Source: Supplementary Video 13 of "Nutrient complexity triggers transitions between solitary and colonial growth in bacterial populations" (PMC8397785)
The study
The authors grow the aquatic bacterium Caulobacter crescentus in microfluidic chambers and follow single cells by time-lapse microscopy, to test how the nutrient supplied (the polysaccharide xylan, its monosaccharide xylose, or neither) affects growth, movement and spatial arrangement. Division in this species gives one sessile stalked cell and one motile flagellated swarmer cell.

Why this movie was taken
It is one of the nutrient-switch experiments. One representative chamber is fed first with minimal medium containing xylan as sole carbon source, then with medium without any carbon source. Cells (most likely wild-type CB15; the caption does not name the strain) constitutively express a fluorescent protein, most likely mKate2, shown in false-colour magenta; it marks the cells and does not report nutrient state. Single panel; the chamber is 60 × 60 µm and 0.56 µm high, so cells form a monolayer. One image every 8 min, about 24 h; printed labels give the time and the medium. New medium reaches cells about 20 min after a switch. No scale bar was seen.

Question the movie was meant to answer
How do the number, position and spacing of cells develop on xylan, and does anything change after the carbon source is removed?

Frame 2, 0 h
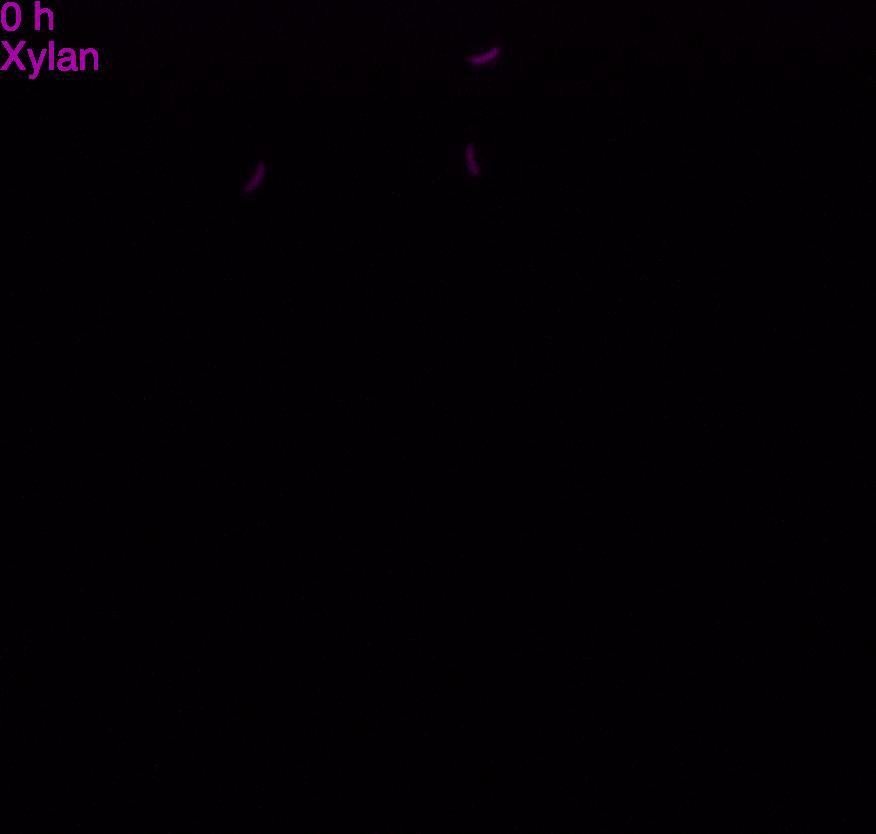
Three *Caulobacter crescentus* cells, well apart from one another, are starting to colonise an almost empty chamber fed with xylan. They are single, short, gently curved rods, the shape that the cytoskeletal protein crescentin is known to give this species. The constitutive fluorescent protein shows their bodies but not stalks, holdfasts or flagella, so one frame cannot tell stalked cells from swarmers.

Xylan is too large to enter the cell whole. From other work, bacteria that use it cut it with secreted or surface-bound enzymes and import the xylose and short oligomers. Some of these products can diffuse away, so a lone cell may lose much of what it releases while close neighbours could share it. Crowding also has a cost, because neighbours compete for the same sugar.

Division links growth to spacing: the stalked daughter can stay anchored by its holdfast and divide again, while the swarmer daughter can swim off or settle nearby before becoming stalked itself. Clusters on xylan would suggest that daughters stay; if they break up after the carbon source is removed, cells are probably adjusting motility or attachment to nutrient supply. At present there is no cluster, and growth and movement cannot yet be judged.

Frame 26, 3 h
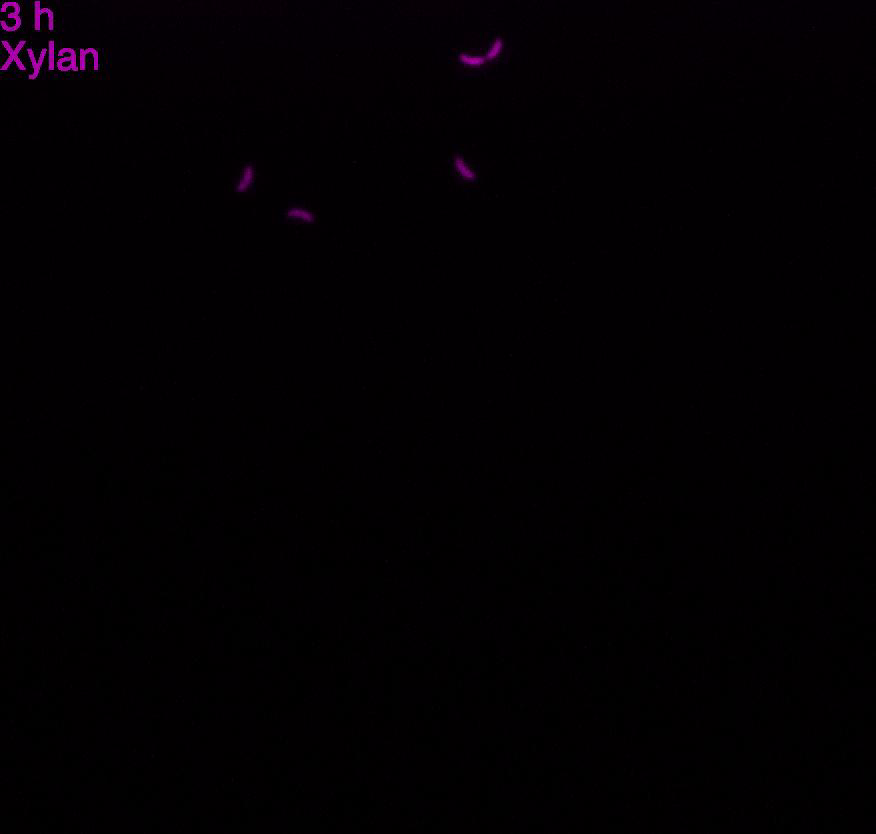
All three founders are growing on xylan and have divided or nearly so, yet sister cells part ways differently. The cell farthest from the others lengthens, kinks at mid-cell and splits during the third hour. One daughter keeps the mother's place, while its sister turns up somewhere new in each image, one to three cell lengths away and on different sides. The middle founder constricts at mid-cell and divides during the second hour; by the next image one daughter is gone from view, and the daughter that stays has since lengthened by about a third.

The stayers are probably stalked cells held by a holdfast and the leavers swarmers. The free daughter's back-and-forth path argues against carriage by a steady flow, though swimming itself is not visible. The third founder is now two curved halves meeting at a sharp angle, in late constriction or just divided.

Growth fits uptake of xylan breakdown products, though carried-over reserves could have fuelled this first division. No cluster has formed.

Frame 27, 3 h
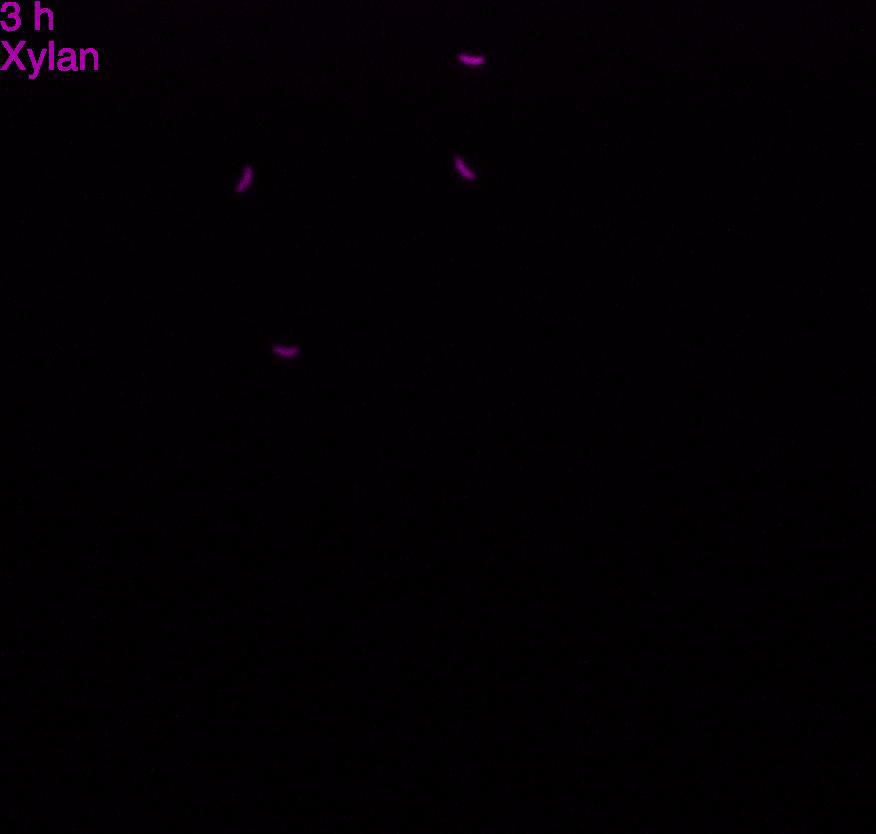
The third founder has finished dividing, and its daughters have already separated: one curved half still lies where the mother was, while the other is gone from that spot. All three founder sites now hold a single cell that has stayed essentially in place, which strengthens the view that these are stalked cells held by holdfasts.

The free daughter of the farthest founder is also no longer where it was, and a single cell now lies about five cell lengths from that place. It is probably that same daughter, still roaming, but it could be the newly released one, because two cells left their places and only one has reappeared. The other has most likely left the chamber. A move of five cell lengths within about 8 min, after a path that kept reversing, fits swarmer swimming better than drift in a steady current.

On xylan, at this very low density, division is so far spreading cells out. Births raise the local count only if the mobile daughter stays, so numbers have hardly grown.

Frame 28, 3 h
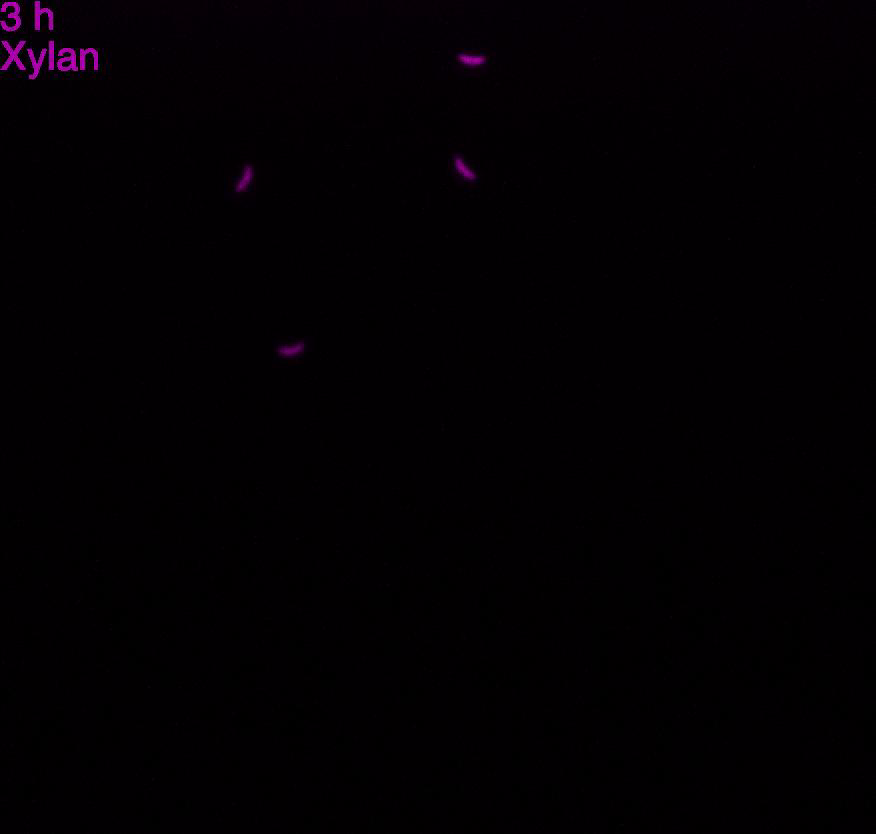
The roaming daughter has paused. The cell out beyond the farthest founder, probably that founder's swarmer, has kept its place, only turning slightly and shifting by about a fifth of a cell length, after moving by one to five cell lengths in each earlier image. A pause this short does not show adhesion. In this species, surface contact is known to promote holdfast secretion, and retracting pili bring the pole to the surface and help trigger this (PMC6581867), so a cell testing the surface could wobble like this. But a swarmer may also simply have turned up in nearly the same place twice, or be held loosely under the low chamber roof.

The three founder-site cells have hardly moved, in keeping with holdfast anchoring. No cell has divided, arrived or left, and none has clearly lengthened, so this interval is too short to measure growth on xylan.

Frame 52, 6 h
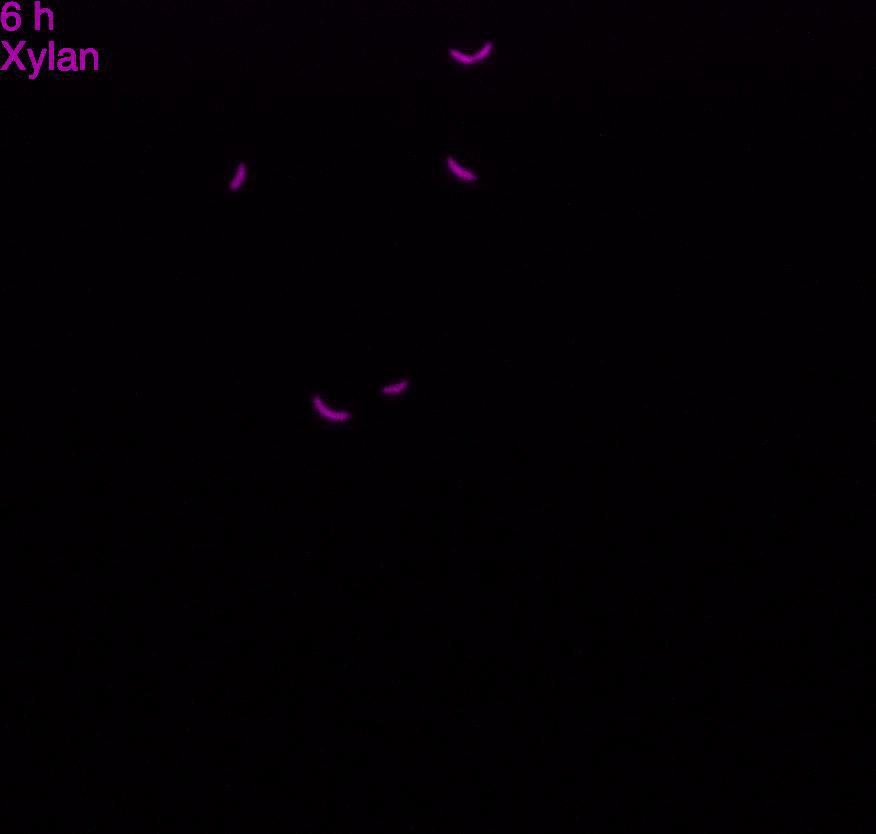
The cells are now completing a second round of growth on xylan, which makes carried-over reserves a weaker explanation. The farthest and middle founders lengthen, kink at mid-cell and separate at almost the same time, close to 6 h, about 3.4 and 4.4 h after their previous divisions. Each keeps one daughter in place, while the other lies nearby at first and then leaves, again as expected for stalked and swarmer sisters. The third founder is bent sharply at mid-cell, probably in late constriction.

The roaming cell pivoted and wandered in changing directions while growing, jumped about two and a half cell lengths near 5 h, and only then held its place. It has lengthened without dividing since its birth some 4 h ago, in line with the known delay while a swarmer becomes stalked. A short cell now lies about two cell lengths from it, probably one of the freed daughters; the other is out of view. Four cells have become five, so loss still offsets births, though this pair could be the start of a cluster if the newcomer stays.

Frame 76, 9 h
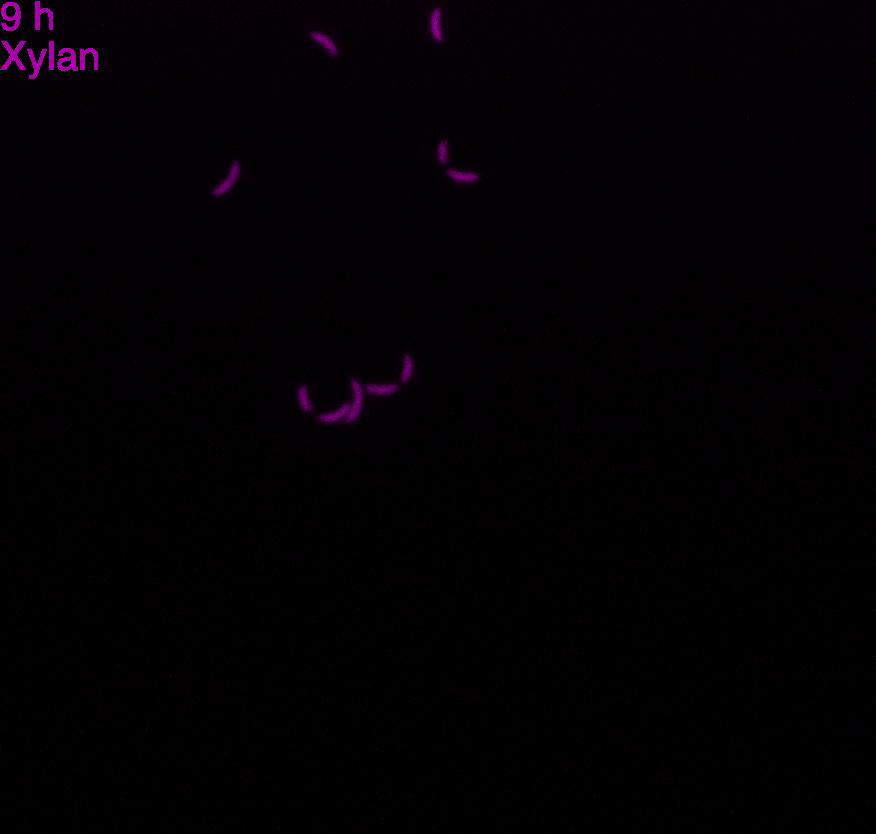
The first cluster is forming because some daughters now stay near other cells. The roaming cell held its place and divided about an hour and a half into this interval. Its daughter settled between it and the short newcomer, then swung round against its mother and lengthened. Mother and newcomer have since divided or nearly so, leaving five bodies in a chain a few cell lengths across. The daughter probably attached early by pili and holdfast instead of swimming off, but pinning under the low roof remains possible. Sharing of xylan breakdown products is plausible but untested here.

Elsewhere, founder daughters still leave their birthplaces. The middle founder's disappeared from its side just as a free cell, probably the same one, appeared several cell lengths away; it roamed further across the chamber and later left view.

Founder and roamer sites now divide about every 1.5-2.7 h, faster than the earlier 3.5-4.5 h, so growth on xylan has sped up, perhaps after a lag. Counting the nearly separated pairs, five cells have become ten: births now outpace losses.

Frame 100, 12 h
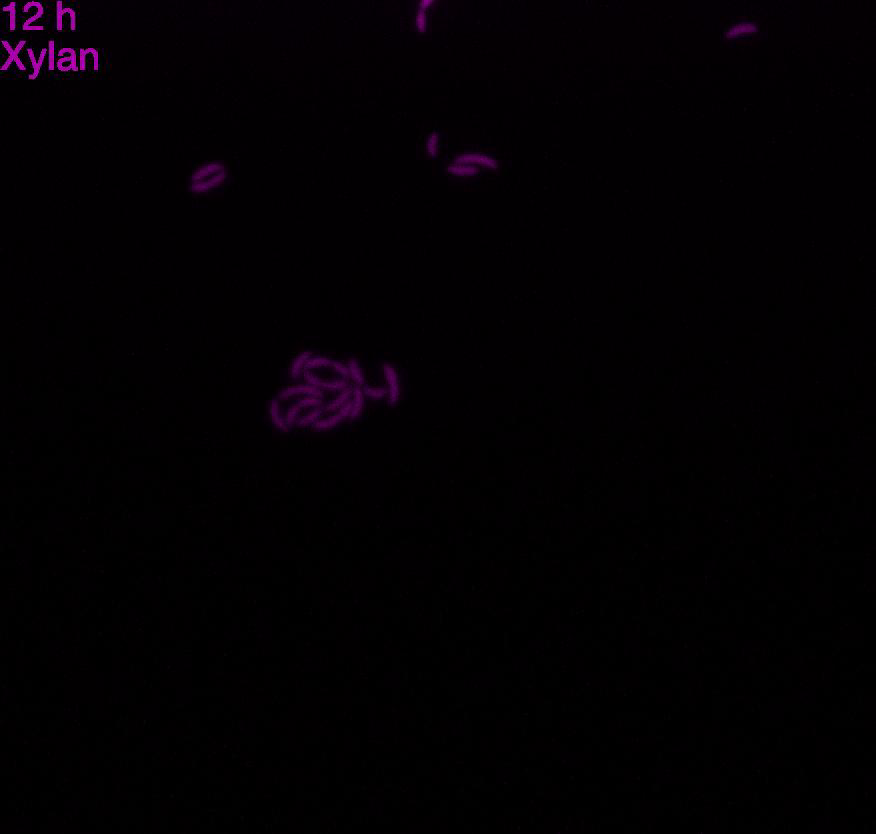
The cluster is now growing mainly because daughters stay, so one patch turns from an open chain into a compact monolayer. Five bodies become roughly 14 or 15 in about three hours, as cells divide in place and their curved offspring fill the gaps and pack side by side. Early on, the chain's outer daughter vanishes from its end as a cell appears within the ring, possibly the same one.

This increase needs a doubling about every two hours, close to the pace at the isolated founder sites. The cluster therefore stands out by retaining cells, not by clearly faster growth; sharing of xylan breakdown products remains possible but unproven.

Retention is beginning elsewhere too. Two founder sites first lose a daughter, then keep the next beside the mother, and one now holds three bodies. Swarmers probably attach sooner after birth, although confinement could help hold them. Dispersal persists: a roaming cell settles far away, divides, and one daughter leaves.

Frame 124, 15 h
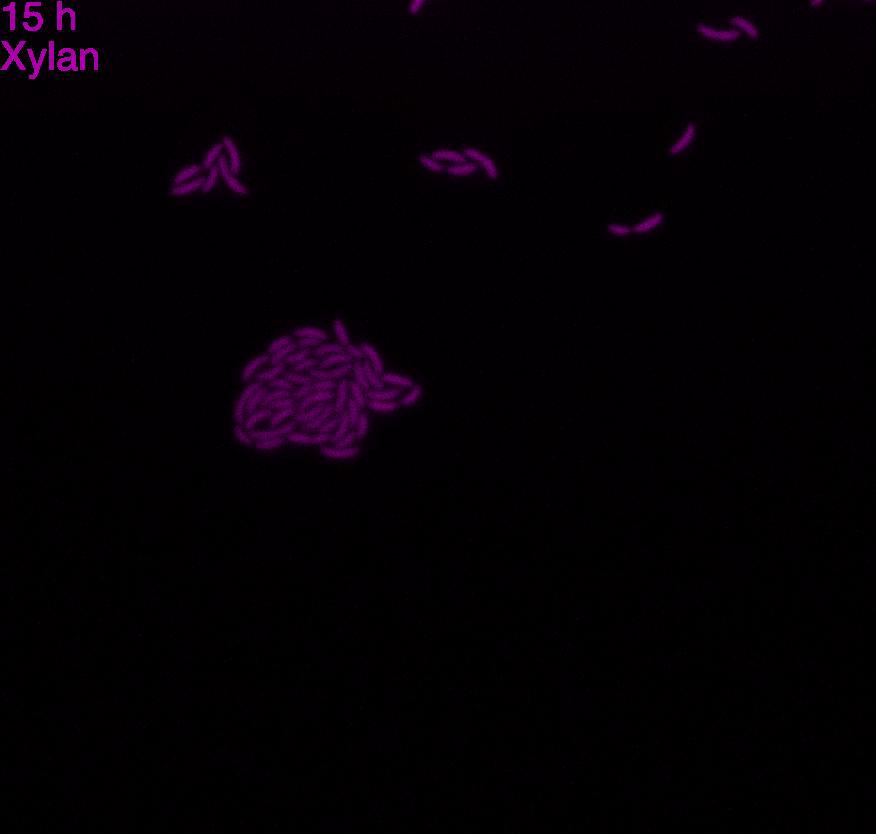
Retention of daughters now turns the cluster into a dense, rounded monolayer. Its roughly 15 bodies become about 45, a doubling every two hours or so, so crowding has not visibly slowed overall growth. Cells fill internal gaps, a side chain closes into a loop joined to the main patch, and the margin advances on every side. Growing cells probably push their neighbours outward, which suggests that adhesions yield, or that some cells hold to one another rather than to the surface.

The nearest founder site goes from two bodies to about six without an obvious loss, growing at a similar pace. Another founder site loses two neighbouring daughters, then extends into a four-body chain. Retention therefore still varies between sites.

Two mobile cells settle a few cell lengths apart in formerly empty space; one stays, lengthens and divides. Dispersal thus continues alongside clustering on xylan, starting new sites while older ones thicken.

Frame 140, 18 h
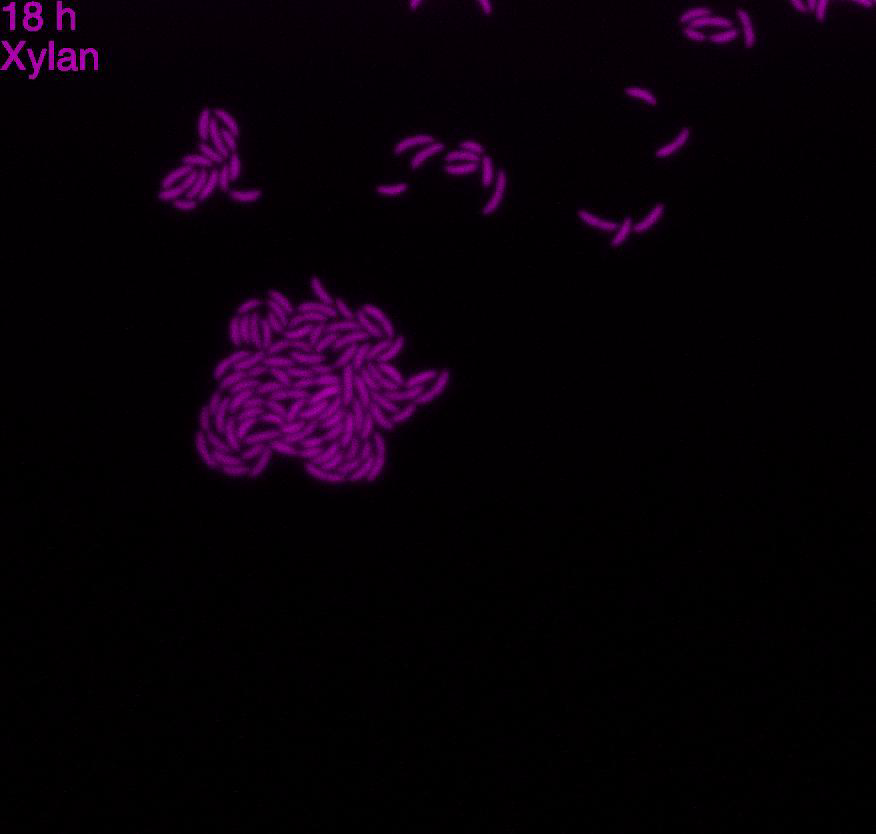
The cluster keeps growing on xylan by retaining nearly all its offspring, but its margin no longer advances evenly. Its roughly 45 bodies become about 90 and its area doubles in a little over two hours, so crowding is still not visibly limiting the sugar supply. The rounded patch becomes lobed: side-by-side cells bulge out at its corners, a notch deepens between two lobes, and small internal gaps open as others fill. Growing cells probably push outward while scattered adhesions hold some of them back.

The small groups grow at a similar pace. The nearest founder site goes from six or seven bodies to about 14, which gives no sign of faster growth in the big cluster. Retention still varies: the chain-like founder group roughly doubles but loosens, and one cell lies apart from it. Of the two recent settlers, one forms a three-cell chain; the other divides, and its probable daughter lies a few cell lengths away.

All cells brighten together, most likely through imaging.

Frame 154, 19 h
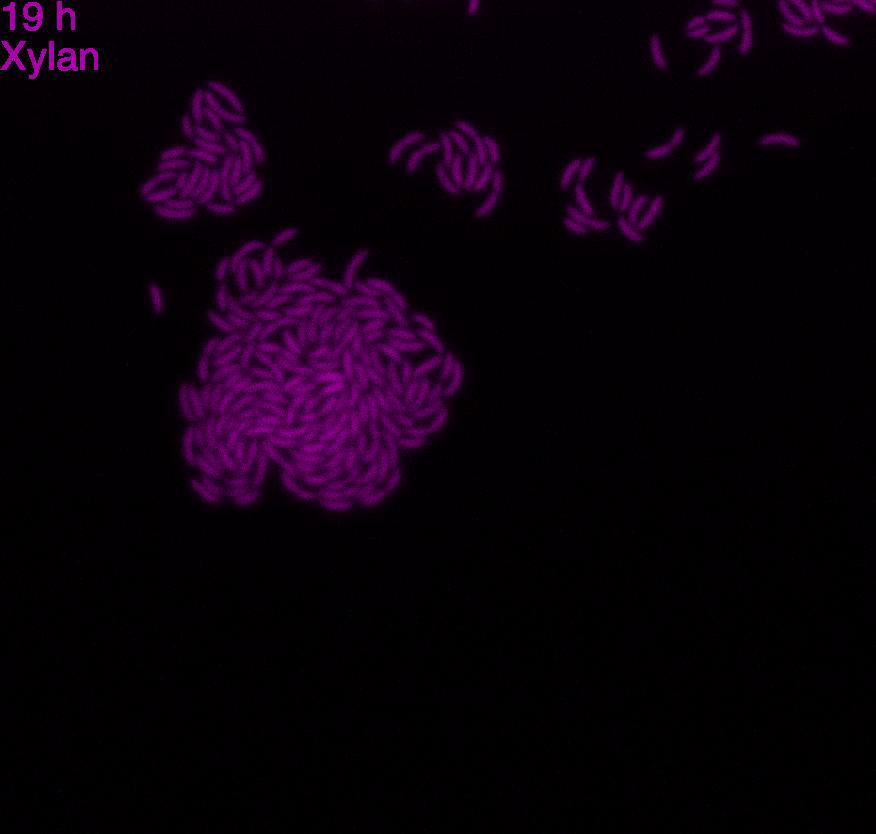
The cluster keeps enlarging on xylan as growing cells fill its outline from within, but it now shows a first, slight slowing. Its roughly 90 bodies become about 150 or more in just under two hours, and its area grows by about two thirds, a doubling time near 2.5 h against about 2.1 h before. The nearest founder site doubles its area in the same interval, going from about 14 to 25 bodies, so the medium still supports fast growth and crowding in the big patch is a likelier brake. Internal gaps close and a projecting spur merges into the margin, but the deep notch persists, probably because some attachments hold while neighbours are pushed outward. Cells at the edge protrude and swing between positions, as if held at one pole by a holdfast or by a neighbour.

The chain-like founder group loses its detached cell but then packs side by side, so its loosening was temporary. The three-cell settler chain becomes two small groups of about ten, partly because long cells were ready to divide; recruitment is possible.

Dispersal continues: the other settler's probable daughter roams, then seems to hold a more distant place, and a lone cell of unknown origin appears beside the main cluster.

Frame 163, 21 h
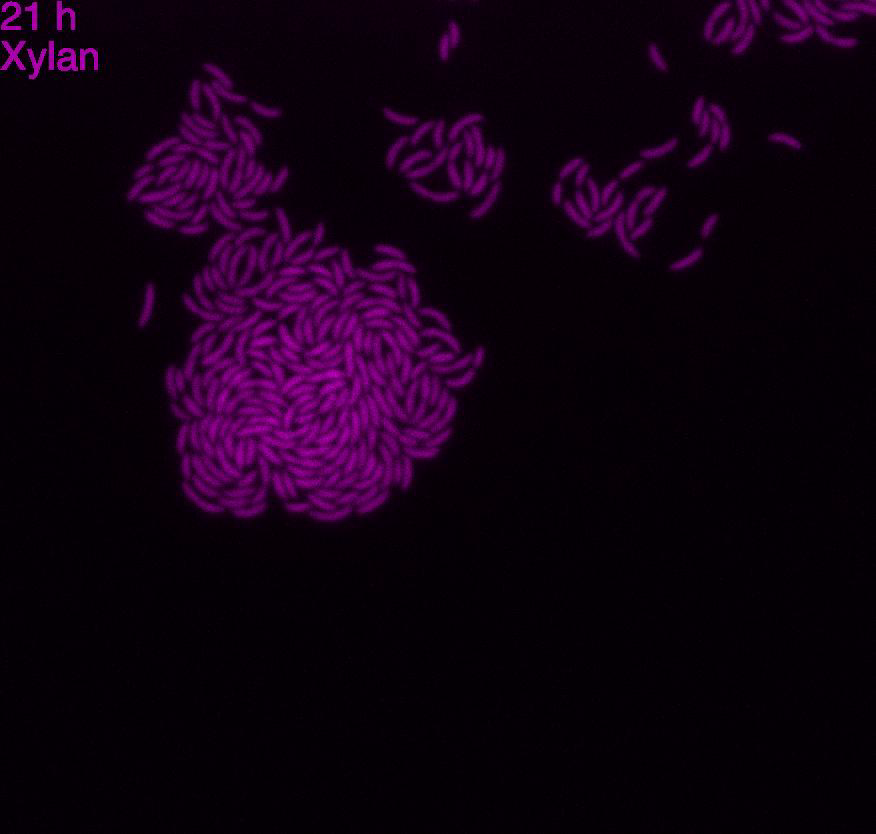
The big cluster is still growing on xylan, but its slowing is now clearer. Over about 70 minutes its outline gains about a quarter in area, whereas a two-hour doubling predicts about half; that means a doubling time near 3.5 h. The nearest founder site gains 40-50% over the same time, close to the old pace, and goes from about 25 to 35 or more bodies. The brake is therefore local to the big patch: sugar shortage in the crowd fits, though tighter packing or cells escaping from its edge could also hold back its outline. The deep notch largely closes as cells grow into it, so whatever held that edge back was not permanent.

The founder site now almost touches the big cluster. Its free end loosens, with cells splaying outward.

Dispersal looks livelier. A distant lone cell divides and loses one daughter, mobile cells pass the middle group and end as a pair, and another cell settles beyond the settler groups, where a neighbour joins it. The lone cell beside the big cluster stays and lengthens, so xylan still supports growth.

